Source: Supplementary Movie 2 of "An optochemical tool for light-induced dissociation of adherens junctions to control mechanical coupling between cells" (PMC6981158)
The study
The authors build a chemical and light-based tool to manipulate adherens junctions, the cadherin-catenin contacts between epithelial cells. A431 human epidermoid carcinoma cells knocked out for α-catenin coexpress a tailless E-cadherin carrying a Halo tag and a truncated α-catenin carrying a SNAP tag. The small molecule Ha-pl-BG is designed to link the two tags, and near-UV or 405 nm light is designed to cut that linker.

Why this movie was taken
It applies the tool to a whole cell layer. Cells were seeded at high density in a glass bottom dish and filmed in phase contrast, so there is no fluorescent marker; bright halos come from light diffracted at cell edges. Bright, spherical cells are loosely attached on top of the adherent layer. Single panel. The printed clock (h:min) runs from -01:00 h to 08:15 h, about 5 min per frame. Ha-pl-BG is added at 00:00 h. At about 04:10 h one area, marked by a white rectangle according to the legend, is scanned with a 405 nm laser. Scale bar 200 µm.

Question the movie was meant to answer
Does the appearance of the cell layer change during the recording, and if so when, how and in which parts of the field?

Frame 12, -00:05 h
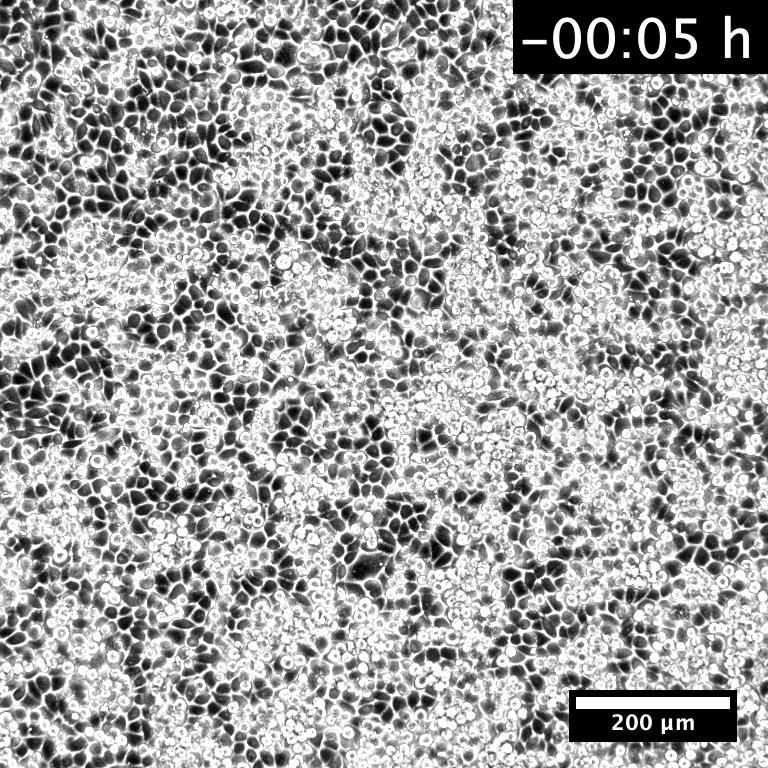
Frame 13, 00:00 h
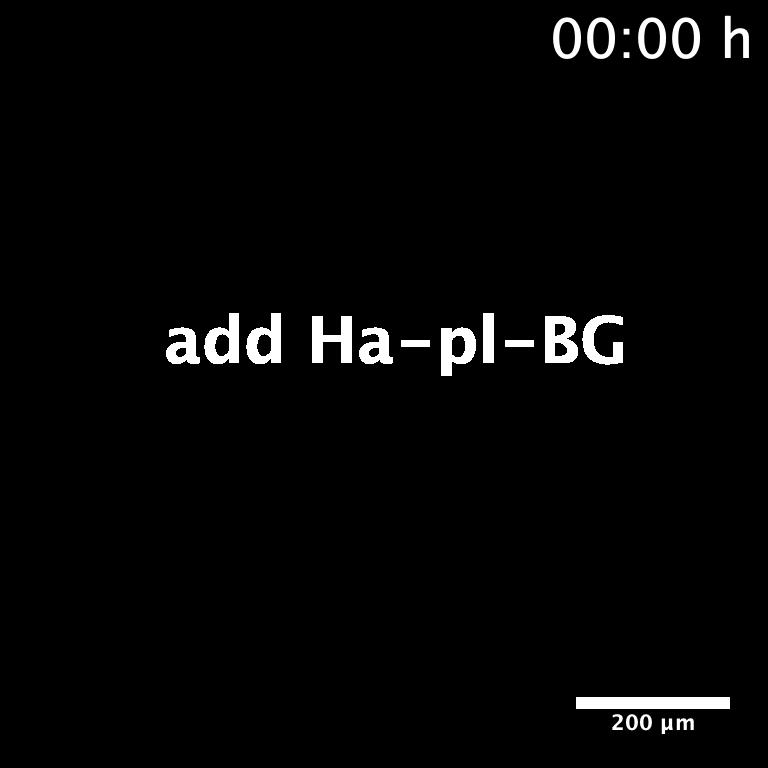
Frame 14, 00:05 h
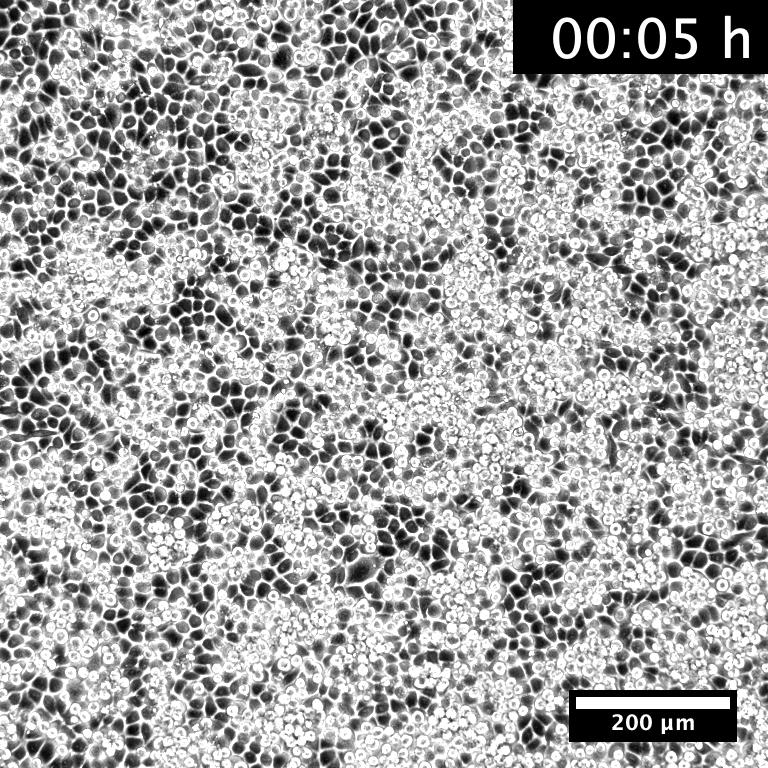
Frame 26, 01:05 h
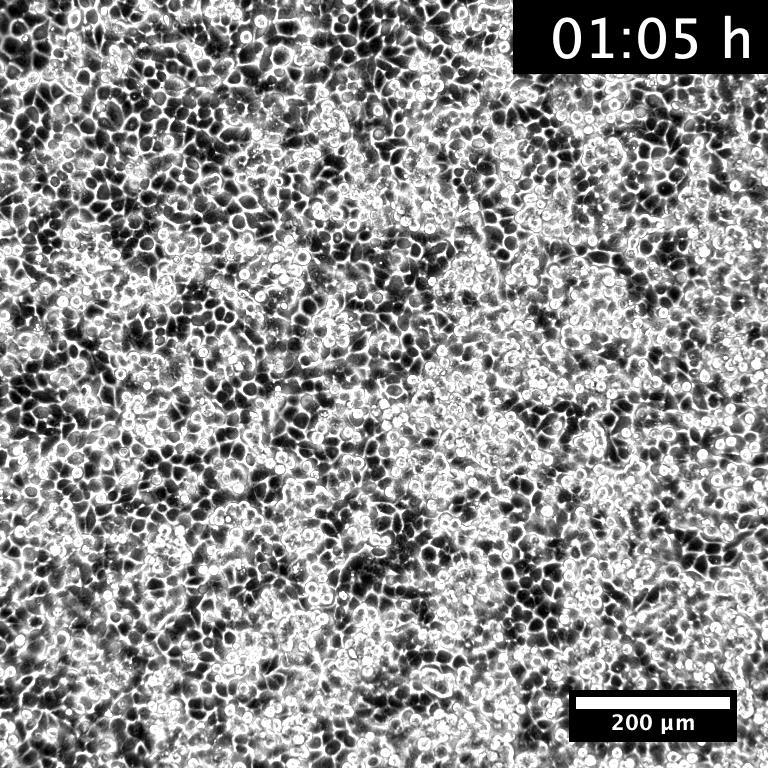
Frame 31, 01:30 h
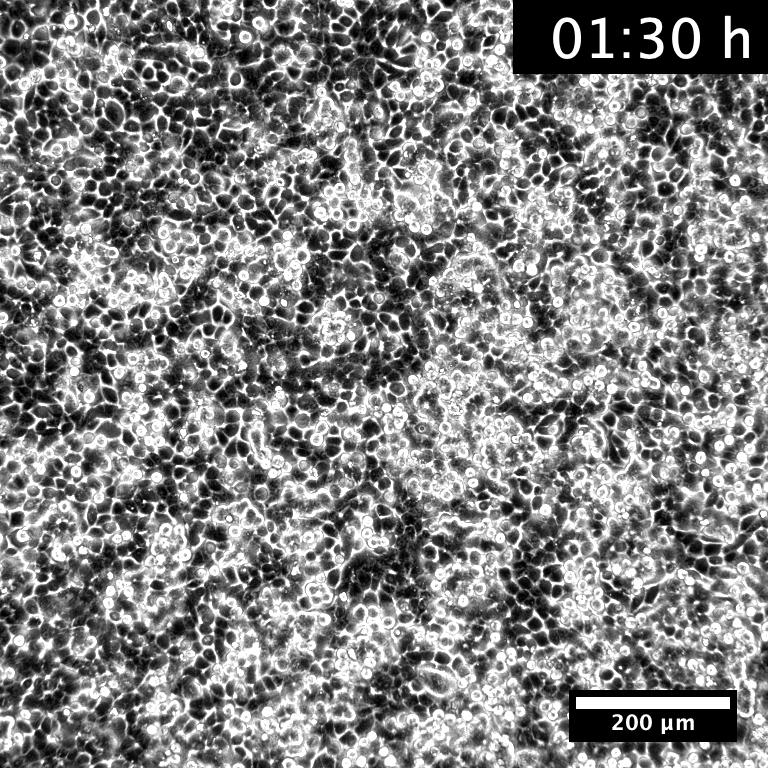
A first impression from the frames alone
Freed adherent cells look smaller and more tightly packed than before linker, so cutting may restore rims but not cell density. In the close-ups, exposed thick-rimmed cells before linker look clearly broader than exposed thick-rimmed cells in the same area from 04:15 h to 08:15 h. The late cells look closer in size to the mosaic polygons at 03:10 h. This is judged by eye, not measured. If real, cells that joined the sheet while it was coupled stayed in it after the bridge was cut: adhesion is reversible but integration is not. Extra crowding could also explain why freed cells rearrange at only about half the pre-linker pace, which the notes leave open. Taller, rounder cells with a smaller footprint could look similar without any change in number.

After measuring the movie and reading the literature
Freed cells have smaller outlines than before linking
When light cut the artificial link between skin-cancer cells, their bright outlines came back at once, but in one film the cells that could be cleanly outlined were about a quarter smaller than before the link was added and stayed so for four hours; whether extra cells stayed in the layer is not shown.

The key test, counting cells in the bottom layer before linker and after light, cannot be run: there are no nuclei and no depth, and following individual cells across the cut failed. What follows is therefore about outlines, in one field of one movie.

In these carcinoma cells a missing junction protein is replaced by a drug bridge that violet light cuts. Bridging turns a bright, pile-covered layer into a flat dark mosaic; light restores bright outlines at once. In the left part of the lit band, clean individually bounded cells had a median dark interior of 161 µm² (383 outlines, 3 frames) and 163 µm² (367, 3 frames) around linker addition, 123 µm² (256, 4 frames) in the first half hour after light and 121 µm² (404, 7 frames) up to 08:15. The adjusted ratio is 0.77 (CI 0.74-0.79), lower in eight of eight strips. Brightness and blur tests do not close the gap. The drop was present at 01:35, during compaction, and stayed flat after the cut.

Packing is less clear. Adjacent measured pairs moved from 18.7 µm to 17.3, 17.9 and 16.9 µm with unchanged gaps and intervals that touch or nearly touch, but nearest-neighbour distance barely changed. Two looser segmentations found no size drop at all; they merge fused clusters, yet they lend no support. On the right of the band clean cells went from 150 (n=49) to 143 (n=17) at 04:15. About half as many cells could be outlined after light, and size may have been falling before linker (ratio 0.94, CI 0.83-1.03).

Very bright piles, a proxy for loose cells, covered 35% of the left band before, 4% when coupled, 14-19% after; on the right 43%, 3%, 23-31%. Some return is visible, so 'integration is not reversible' is too strong. Partial expulsion would fit, but the proxy is not a count.

Movie 7, another cut sheet, has freed interior cells of 167-184 µm², below the untreated sheet of Movie 6 (254-287) but as large as Movie 2 cells before linker. Different seeding makes this no replication.

The source shows stills only (Fig. 3c) and says excess cells are pushed out immediately. I found no size or density measurement in the passages read. What is left as new is the unrecovered outline size.

Judgement: smaller outlines confirmed for clean cells in the left band; tighter packing weak; cause untested. Retained cells about 40%, smaller footprint at constant number 25%, selection 20%, ordinary crowding 10%. A nuclear label with z-stacks and light-only and time-only controls would decide.

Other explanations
1) Smaller, taller or rounder cells, same number. For: interior area falls 24%, pair spacing predicts only about 8-18% and nearest-neighbour distance almost none. Against: gaps do not widen; footprint falls before the cut. About 25%.
2) Selection: after light about half as many clean cells are measurable, and large dark fused units are rejected; clean small cells may be newly expelled ones. The pre-light fall (frames 26-40) also rests on a dwindling set (62, 55, 27 cells). For: checks. Against: survives brightness matching in every strip. About 20%.
3) Ordinary crowding with time: pre-linker fall of about 6% (CI includes none); untreated Movie 6 falls about 10% interior and 20% nearer the edge in 8 h. Against: flat for 4 h after light. About 10%.
4) Focus, haze or scaling: equal grey levels and perturbation tests. <5%.
5) 405 nm damage: I have no light-only control; the fall precedes light. <5%.

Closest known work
Nearest opened: PMC6981158 (source): same movie, compaction, reintegration and immediate expulsion described without numbers. Left as new: outline size of clean cells does not return, and bright pile area returns only partly.
PMC10562482 (opened, keyword passages): reversible light-controlled E-cadherin, cluster and spheroid size; no packing of a confluent layer in the passages read.
PMC4514802 (opened, keyword passages): E-cadherin-dependent entry of cells from on top of a monolayer, and one DN-E-cadherin cell staying round on top; no acute release.
PMC11378474 and PMC8496789: abstracts only; overcrowding and extrusion, rounded-cell reintegration.

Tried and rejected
Whole-field watershed and half-max segmentation: no drop; fused units and floating cells contaminate them, reported as adverse. First multi-threshold script returned nothing. Ring detector missed most visible rings. Same-cell matching 62 to 64 failed. Mosaic polygon size not reliably measured, so 'late cells match the mosaic polygons' is untested. The half-pace rearrangement claim was not tested. Unlit regions late hold only 3-6 clean cells, too few for a control.

